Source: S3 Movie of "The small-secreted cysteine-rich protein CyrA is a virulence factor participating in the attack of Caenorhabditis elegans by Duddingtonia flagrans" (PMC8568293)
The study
Duddingtonia flagrans is a fungus that catches nematodes in adhesive, ring-like trapping networks, pierces the cuticle, forms a rounded swelling just inside the worm (the infection bulb) and then grows hyphae through the body. The authors study CyrA, a small fungal protein predicted to be secreted, during attacks on Caenorhabditis elegans.

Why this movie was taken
It is the untreated control for movies of fungus given Brefeldin A (blocks ER-to-Golgi transport) or lacking the exocyst gene exoA. Strain sNH65 makes CyrA-mCherry from cyrA's own promoter. It was kept with worms on thin low-nutrient agar for 24 h at 28°C; then a piece of agar was placed upside down on a drop of water. Red is CyrA-mCherry; grey is the transmitted-light image of fungus and worms. Single panel, opening with a title card. A clock in minutes is printed, reading 95 min in the last frame; the frame interval is not stated. Scale bar 20 µm.

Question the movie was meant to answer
In untreated fungus, where and when is CyrA-mCherry signal seen in the fungus and captured worm, and does it change over time?

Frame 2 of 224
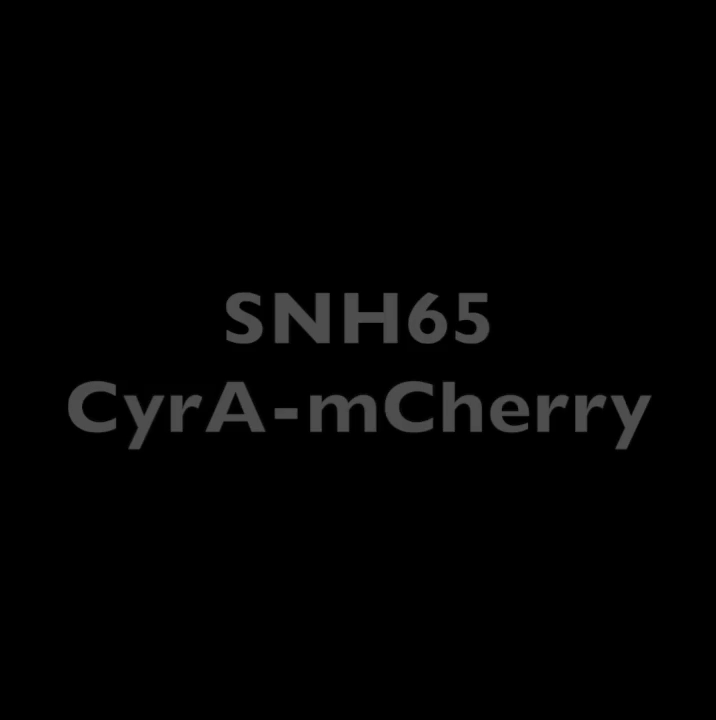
Duddingtonia flagrans lives on decaying matter but turns predator when nematodes are near, building looped hyphae coated with adhesive. A trap cell that holds a C. elegans pierces the collagen-rich cuticle, swells into an infection bulb just beneath it, and sends out hyphae that digest the body. Proteins bound for the worm should follow the usual fungal route: a signal peptide directs them into the ER, vesicles carry them through the Golgi, motors move the vesicles along the cytoskeleton, and the exocyst tethers them at the plasma membrane where they fuse. In other filamentous fungi this traffic converges on growing tips.

CyrA is predicted to take this route. Because its own promoter drives CyrA-mCherry, the signal reports both when the fungus makes the protein and where it accumulates: as moving puncta if it is packed in vesicles, at the bulb or penetration site if secretion is focused there, or inside the worm if it is released and spreads. mCherry tolerates acidity, so vacuoles holding tagged protein or its cleaved tag could also glow. This untreated strain sets the baseline for blocking ER-to-Golgi transport or removing ExoA.

The frame is only the title card naming the strain and fusion, so the state of fungus and worm is not yet known.

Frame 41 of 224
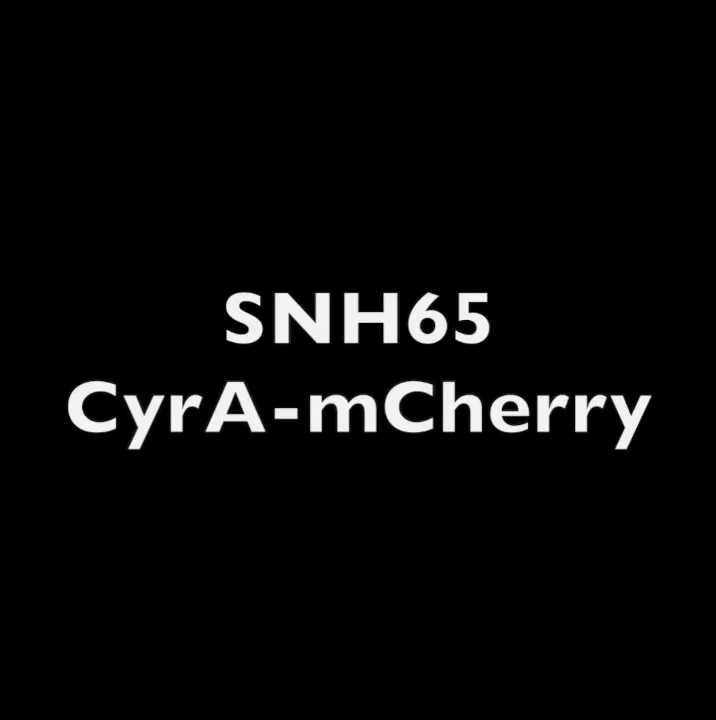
The fungus and its prey have not yet come into view: the title card naming the strain and the CyrA-mCherry fusion is still showing, so this interval says nothing about where the protein sits or whether a worm has been penetrated. The card's fading is an editing effect, not a change in mCherry signal.

The first frames of the living sample will be the reference for everything later. Fungus and worms shared the agar for 24 h before mounting, so traps have probably already formed and some captures may be well advanced when recording opens. CyrA-mCherry present at the start would therefore reflect synthesis and transport before imaging, and only a later rise, fall or relocation could be read as a response during the recorded attack.

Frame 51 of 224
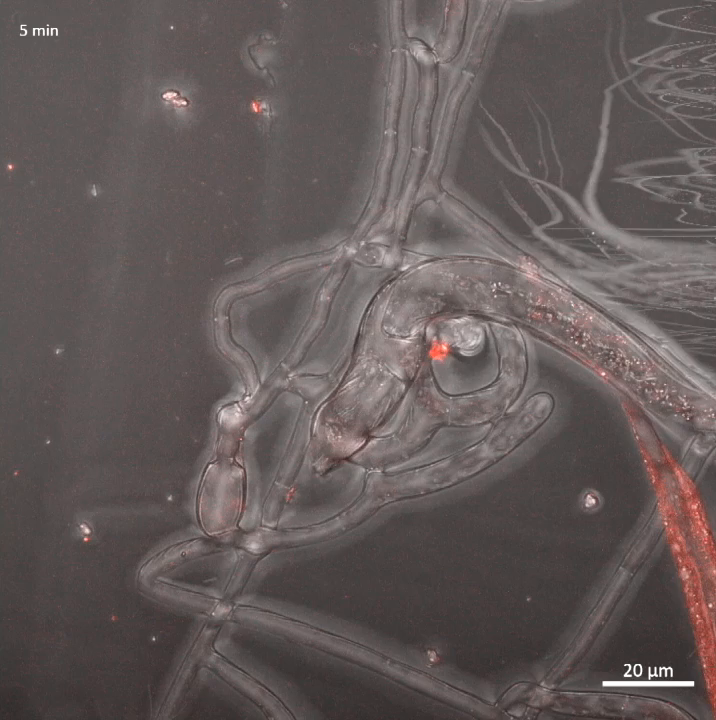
The fungus already holds a worm when the living sample first appears, at 5 min: one end of the nematode is bent through a multi-celled trapping loop, whose adhesive probably anchors it. Scan-distorted streaks nearby suggest another worm is still thrashing, so live prey and advanced capture coexist. A rounded outline lies inside the held end, but it could be an infection bulb or the worm's own anatomy, so penetration is not yet certain.

Most hyphae and trap cells show little CyrA-mCherry, with faint specks in some. The held worm contains scattered puncta that could be secreted protein, though C. elegans gut granules autofluoresce. A narrow body beside it, probably another worm or part of one, glows far more strongly and evenly; released CyrA or dead-tissue autofluorescence could explain that. A compact bright patch sits at the worm's edge within the loop, but loose debris glows too, so it cannot yet be called a secretion site. This is the baseline.

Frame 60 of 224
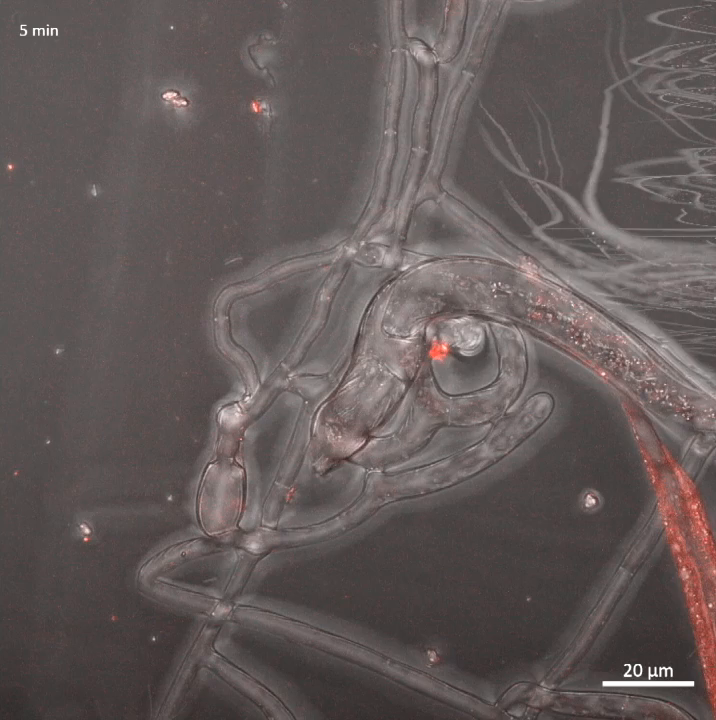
The fungus and worm have not advanced in this interval: the clock stays at 5 min and even the thrashing worm's scan streaks are identical, so this is one recorded moment held on screen. The lack of change in CyrA-mCherry therefore does not show that secretion is steady or stalled.

This moment does add some detail to the baseline. The worm held in the loop is sharply outlined while its neighbour smears, so it was nearly still during the scan, either firmly glued or already paralysed or dead. Beside the loop, one swollen, barrel-shaped cell in the fungal network carries a faint, diffuse haze with a few specks, slightly above the neighbouring hyphae. That could be CyrA-mCherry in the secretory pathway or vacuoles, or simply autofluorescence. Specks that move, or a rise in signal inside the held end of the worm, would favour active delivery.

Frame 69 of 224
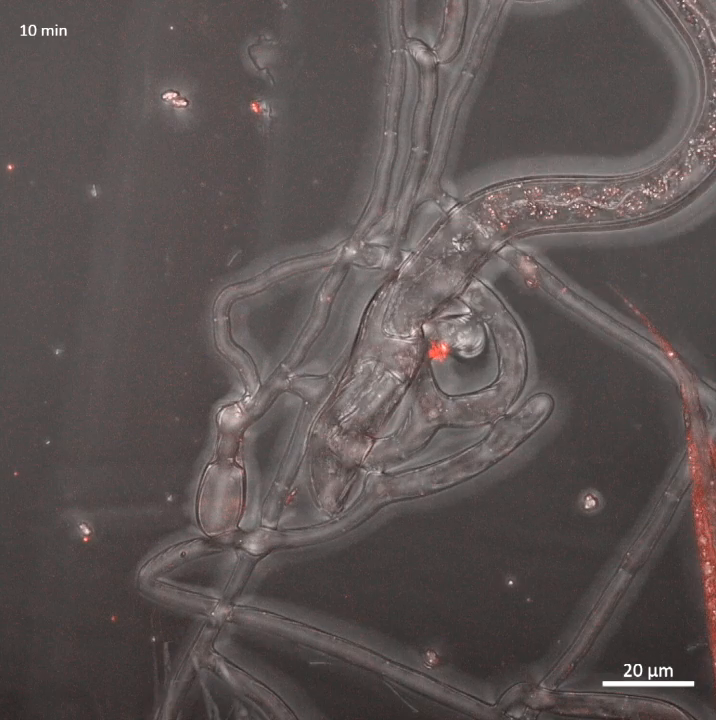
The captured worm is alive and struggling: between 5 and 10 min its free body swings to the opposite side of the trap, while the held end stays threaded through the loop and reaches roughly 10 µm farther beyond it. This corrects my suggestion that it might be paralysed or dead. The adhesive, or simply the tight loop, restrains it.

The new posture shows the worm's puncta lining both sides of a sinuous gut lumen, which favours autofluorescent gut granules over delivered CyrA. They start behind a granule-free region with a star-like structure, possibly the pharyngeal grinder, so the fungus probably holds the head. The rounded outline stays with the loop as the worm shifts, making a trap cell crossing it more likely than an infection bulb.

The bright neighbour now shows a tapered end, consistent with a worm's tail; its signal remains ambiguous. The patch inside the loop is unchanged, and trap cells show no clear rise in CyrA-mCherry.

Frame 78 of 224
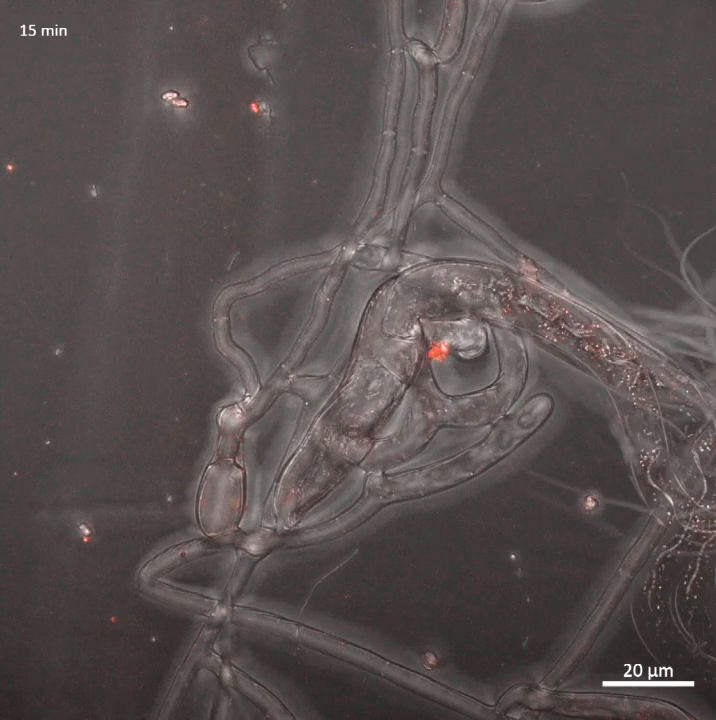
The captured worm is still fighting the trap. Between 10 and 15 min its free body swings back across the loop, bending sharply where it leaves the trap, and its gut granules smear into wavy tracks farther back because it thrashes during the scan. The presumed head also shifts by nearly 10 µm beyond the loop, yet the part gripped by the trap cells stays put. The neuromuscular system therefore still works, and any penetration has not yet disabled it.

The strongly glowing neighbour is no longer visible where it lay. It was probably a mobile or displaced worm, or even the captive's own tail, so its disappearance says nothing about CyrA-mCherry levels.

The compact bright patch keeps its place in the loop while the worm pivots, which fits material stuck to the trap, although a pinned spot on the cuticle would also stay still. The trap cells, including the faint barrel-shaped one, show no clear rise in CyrA-mCherry, and no infection bulb is recognisable.

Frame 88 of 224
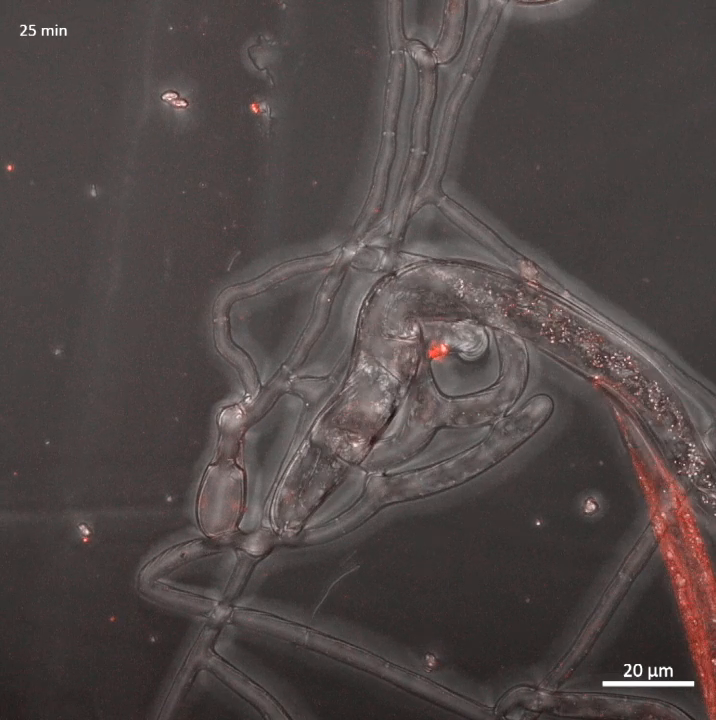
The fungus may be starting to load CyrA-mCherry at the captive: by 25 min a faint, rounded glow about 10 µm across lies in the gripped part of the presumed head, slightly above the tissue around it. It is weak enough that trap-cell signal or autofluorescence could explain it, and no infection bulb can be identified from it alone.

The captive's struggle eases, at least in these samples: at 20 min its free body still smears farther from the trap, but at 25 min everything in view is sharp. It may be tiring or weakening, though with one scan every 5 min a pause between bouts looks the same.

The strongly glowing worm body is back beside it by 20 min, its tapered end along the captive's flank, so its earlier disappearance was movement, not loss of signal. The glow fills much of its width, well beyond the granule pattern in the captive's visible gut, as CyrA-mCherry spread through a worm's tissues would; dying tissue also autofluoresces, and this could still be the captive's own tail. The patch in the loop and the trap cells show no clear change.

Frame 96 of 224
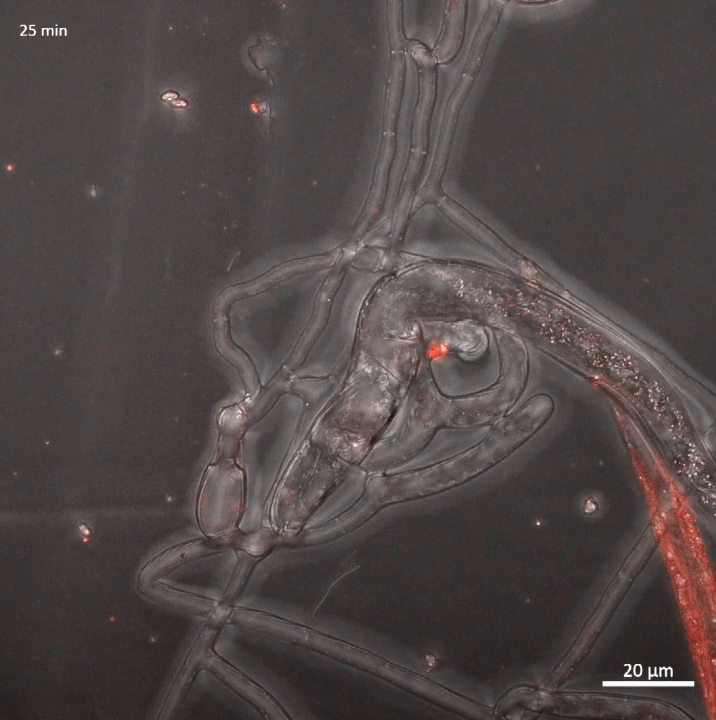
The captive and the trap have not moved on in time: the clock stays at 25 min and every structure, including the worm's gut granules, is unchanged, so this is the same scan held on screen. It therefore adds no support to the idea that the worm is tiring, and the steady CyrA-mCherry signal says nothing about whether the fungus is still secreting.

The sharp scan does help with the baseline. The barrel-shaped fungal cell holds a few faint specks in an otherwise pale interior, which could be CyrA-mCherry in vesicles or vacuoles, but only movement or brightening in later scans would separate these from autofluorescence. Where trap cells press against the presumed head, the only CyrA-mCherry candidate is the faint rounded glow within the gripped part; no sharp focus marks a penetration site. The compact patch lies in the loop's opening beside a pale, curled structure, so it may be debris or shed material rather than protein released by a trap cell.

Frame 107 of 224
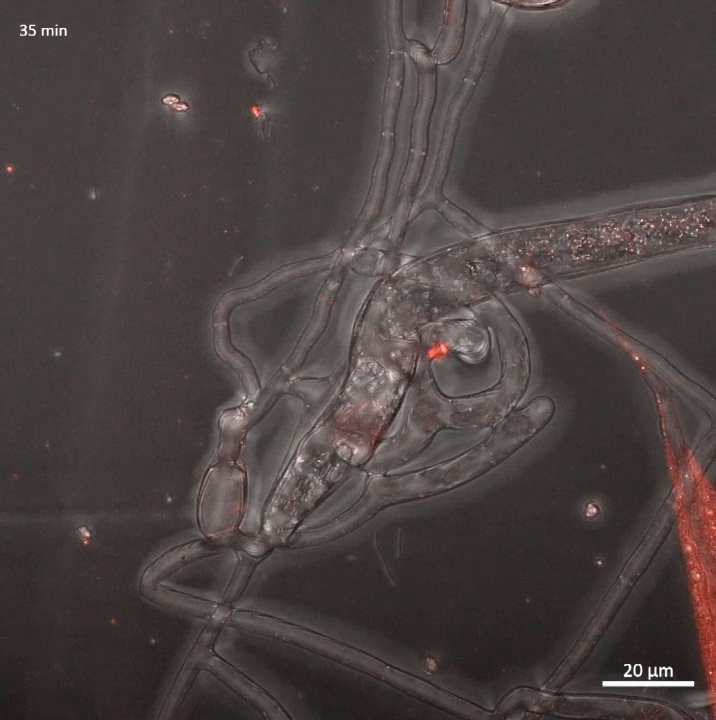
The fungus now shows a convincing CyrA-mCherry build-up at the captive: the faint glow in the gripped part of the presumed head, where a trap cell crosses it, strengthens at 30 and 35 min, and by 35 min it forms a rounded area about 10 µm across whose edge is slightly brighter than its centre. This fits a young infection bulb loading CyrA-mCherry and revives the bulb interpretation I had set aside. In other work on this fungus CyrA gathers in the bulb beneath the cuticle (PMC11237121). Overlapping trap cells or autofluorescence from damaged tissue could still contribute.

Over the same scans the head tip turns coarse and granular, with small vacuole-like shapes, suggesting that tissue there is breaking down, although rotation of the worm could also alter its texture. The worm has not been paralysed: by 35 min its free body has swung across the hyphae and straightened, while the head stays held. Any injury is therefore still local.

The glowing tapered body shifts too, and the patch in the loop stays fixed. The barrel-shaped cell shows no clear rise.

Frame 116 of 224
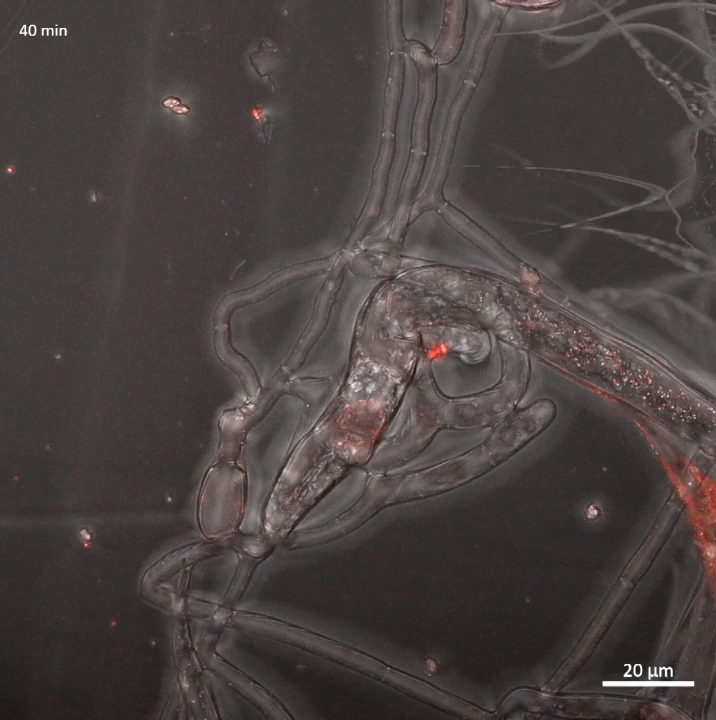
The fungus has probably breached the captive and built an infection bulb. Between 35 and 40 min the diffuse signal in the gripped part of the presumed head resolves into one rounded, bounded compartment about 10-11 µm across, and CyrA-mCherry is already strongest around its edge, especially beside the trap cell and in an arc toward the head tip. The line that seems to divide it is an outline in the transmitted image rather than a gap in CyrA-mCherry. Such a shell fits protein in vesicles beneath the bulb's plasma membrane, or exported and held in the wall, better than protein spreading through host tissue. The entry channel is not visible.

The worm still moves: its free body has swung back across the loop. The coarse vacuole-like shapes in the head tip are less obvious in this posture, so my suggestion of tissue breakdown there is weakened. New scan streaks show vigorous movement nearby, probably by another worm.

The patch in the loop has not changed, and the surrounding trap cells, including the barrel-shaped one, remain dim, so the signal rise appears local to the presumed bulb.

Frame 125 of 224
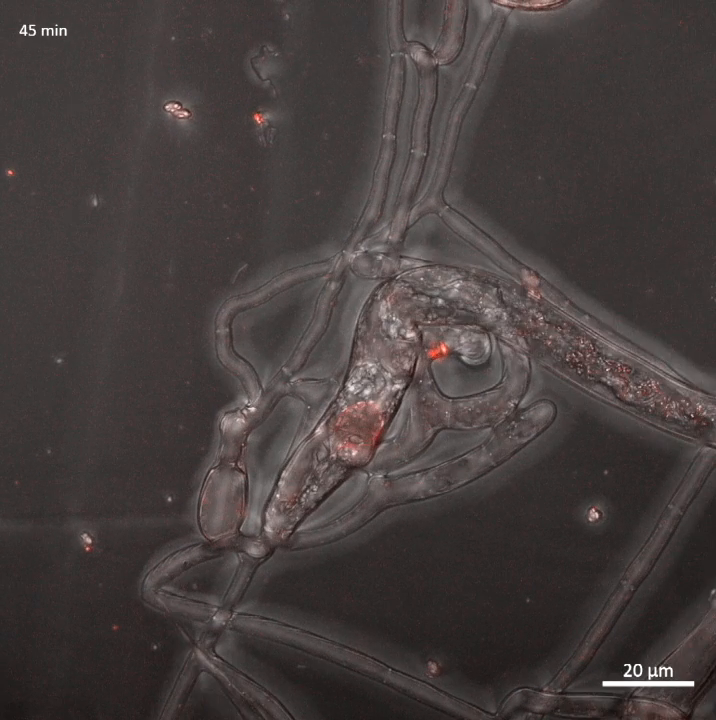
The infection bulb is filling with CyrA-mCherry without growing. Between 40 and 45 min its signal rises both inside and at the edge, while the labelled body stays about 10-11 µm across; the granular cap on its head-tip side, visible in the transmitted image, lies mostly outside the signal. The edge remains the strongest part, brightest on the trap-facing side and toward the head tip, so the fungus is probably delivering CyrA-mCherry to the bulb surface while more is carried or stored inside. Single vesicles are not resolved. No clear halo yet spreads into the head tissue, so escape into the worm is not evident.

The captive has shifted only slightly and scans sharply, which could be weakening or a pause. Its gut granules now lie in a narrower, wavy band, possibly because the worm rotated or its gut contracted.

The strongly glowing body is gone again and the nearby thrashing has stopped or left view, so neither loss reports on CyrA. The barrel-shaped cell and other trap cells remain dim.

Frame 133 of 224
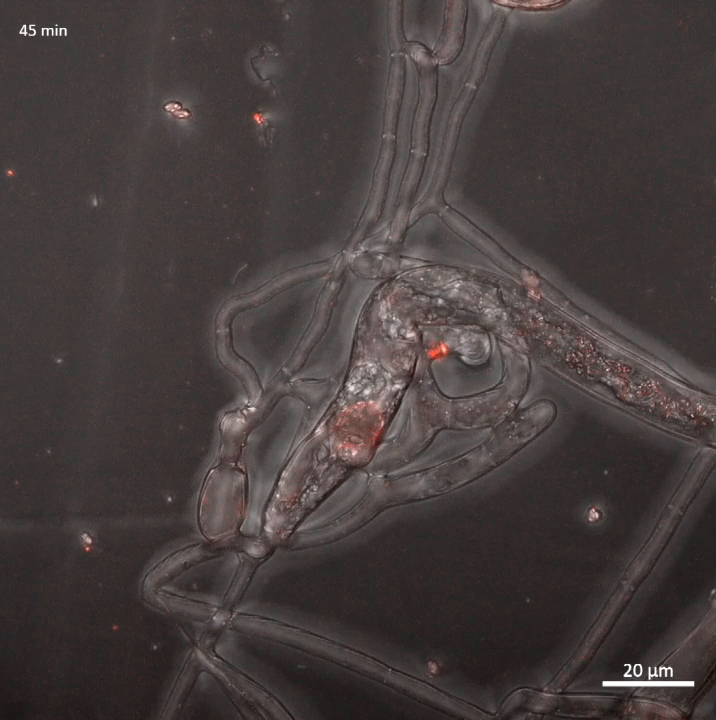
The fungus and captive have not advanced: the clock stays at 45 min and the worm's gut granules and the presumed infection bulb are identical, so this is one scan held on screen. The steady CyrA-mCherry signal therefore does not mean that filling of the bulb has paused, and the worm's stillness is no further evidence of weakening.

The held scan does show how uneven the bulb is. CyrA-mCherry is strongest in its rim and weaker, though clearly present, inside. A small oval outline near the head-tip side may be a vacuole, another organelle or a structure lying above or below; it is not a clear hole in the signal. Just behind the bulb, the worm's tissue is coarse and vesicle-like yet carries little signal. It may be tissue damaged or displaced by the bulb, or normal anatomy; if it is damaged, the damage has not brought strong CyrA-mCherry with it. No trail of puncta links the trap cells to the bulb.

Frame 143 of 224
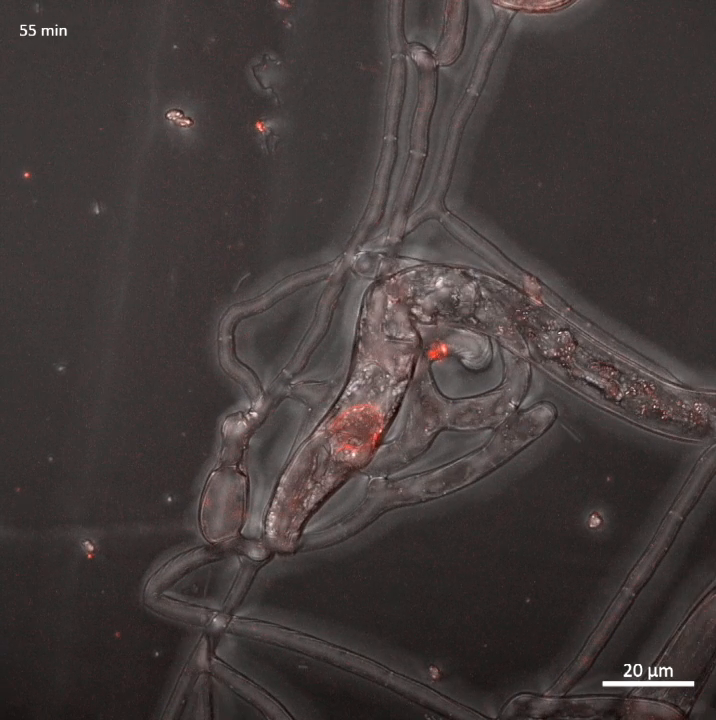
CyrA-mCherry is probably beginning to escape from the infection bulb into the captive. From 45 to 55 min a weak, even glow rises through the head on both sides of the bulb, reaching more than twice its earlier height above background at the tip, while the trunk beyond the bend has hardly changed and trap cells stay dim. A general brightening would have lifted the trap cells too; autofluorescence from dying head tissue remains possible.

The bulb itself keeps loading: rim and interior both brighten, the rim more, into a nearly continuous band strongest on the trap-facing side and toward the head tip, with no change in size. Protein there may lie in vesicles beneath the plasma membrane, in the wall or in the narrow space against host tissue.

The captive is probably losing motor control: three successive scans are sharp, with little displacement. Trapped worms can also fall into a sleep-like quiescence, reported with a related fungus (PMC12205622), so stillness need not mean damage. Inside the bend its tissue takes on coarse, vacuole-like shapes and its gut granules shift, consistent with breakdown or residual gut movement.

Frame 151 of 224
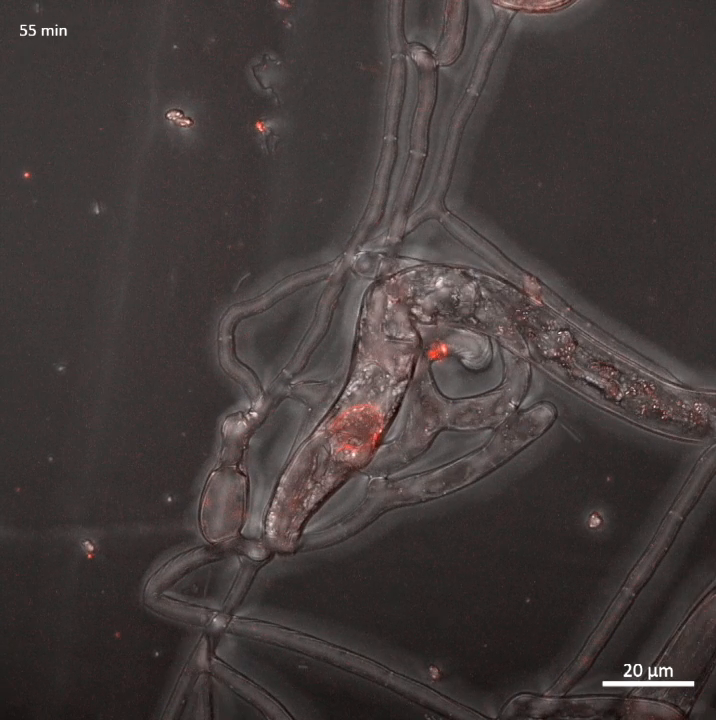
The fungus and captive have not advanced: the clock stays at 55 min and the presumed infection bulb, gut granules and trap cells are unchanged, so this is one scan held on screen. The steady CyrA-mCherry signal does not mean accumulation has levelled off, and the worm's stillness adds nothing to the case for lost motor control.

The held scan does show that some of the strongest CyrA-mCherry lies on the flank where a trap cell abuts the worm, beside the bulb. That is where a penetration channel would be expected, so protein may be concentrated near the entry point, although no channel is visible and the trap cell itself stays dim. No trophic hypha can be made out leaving the bulb, so CyrA enrichment seems to precede obvious colonisation here, unless hyphae lie out of focus or are masked by the coarse host tissue.

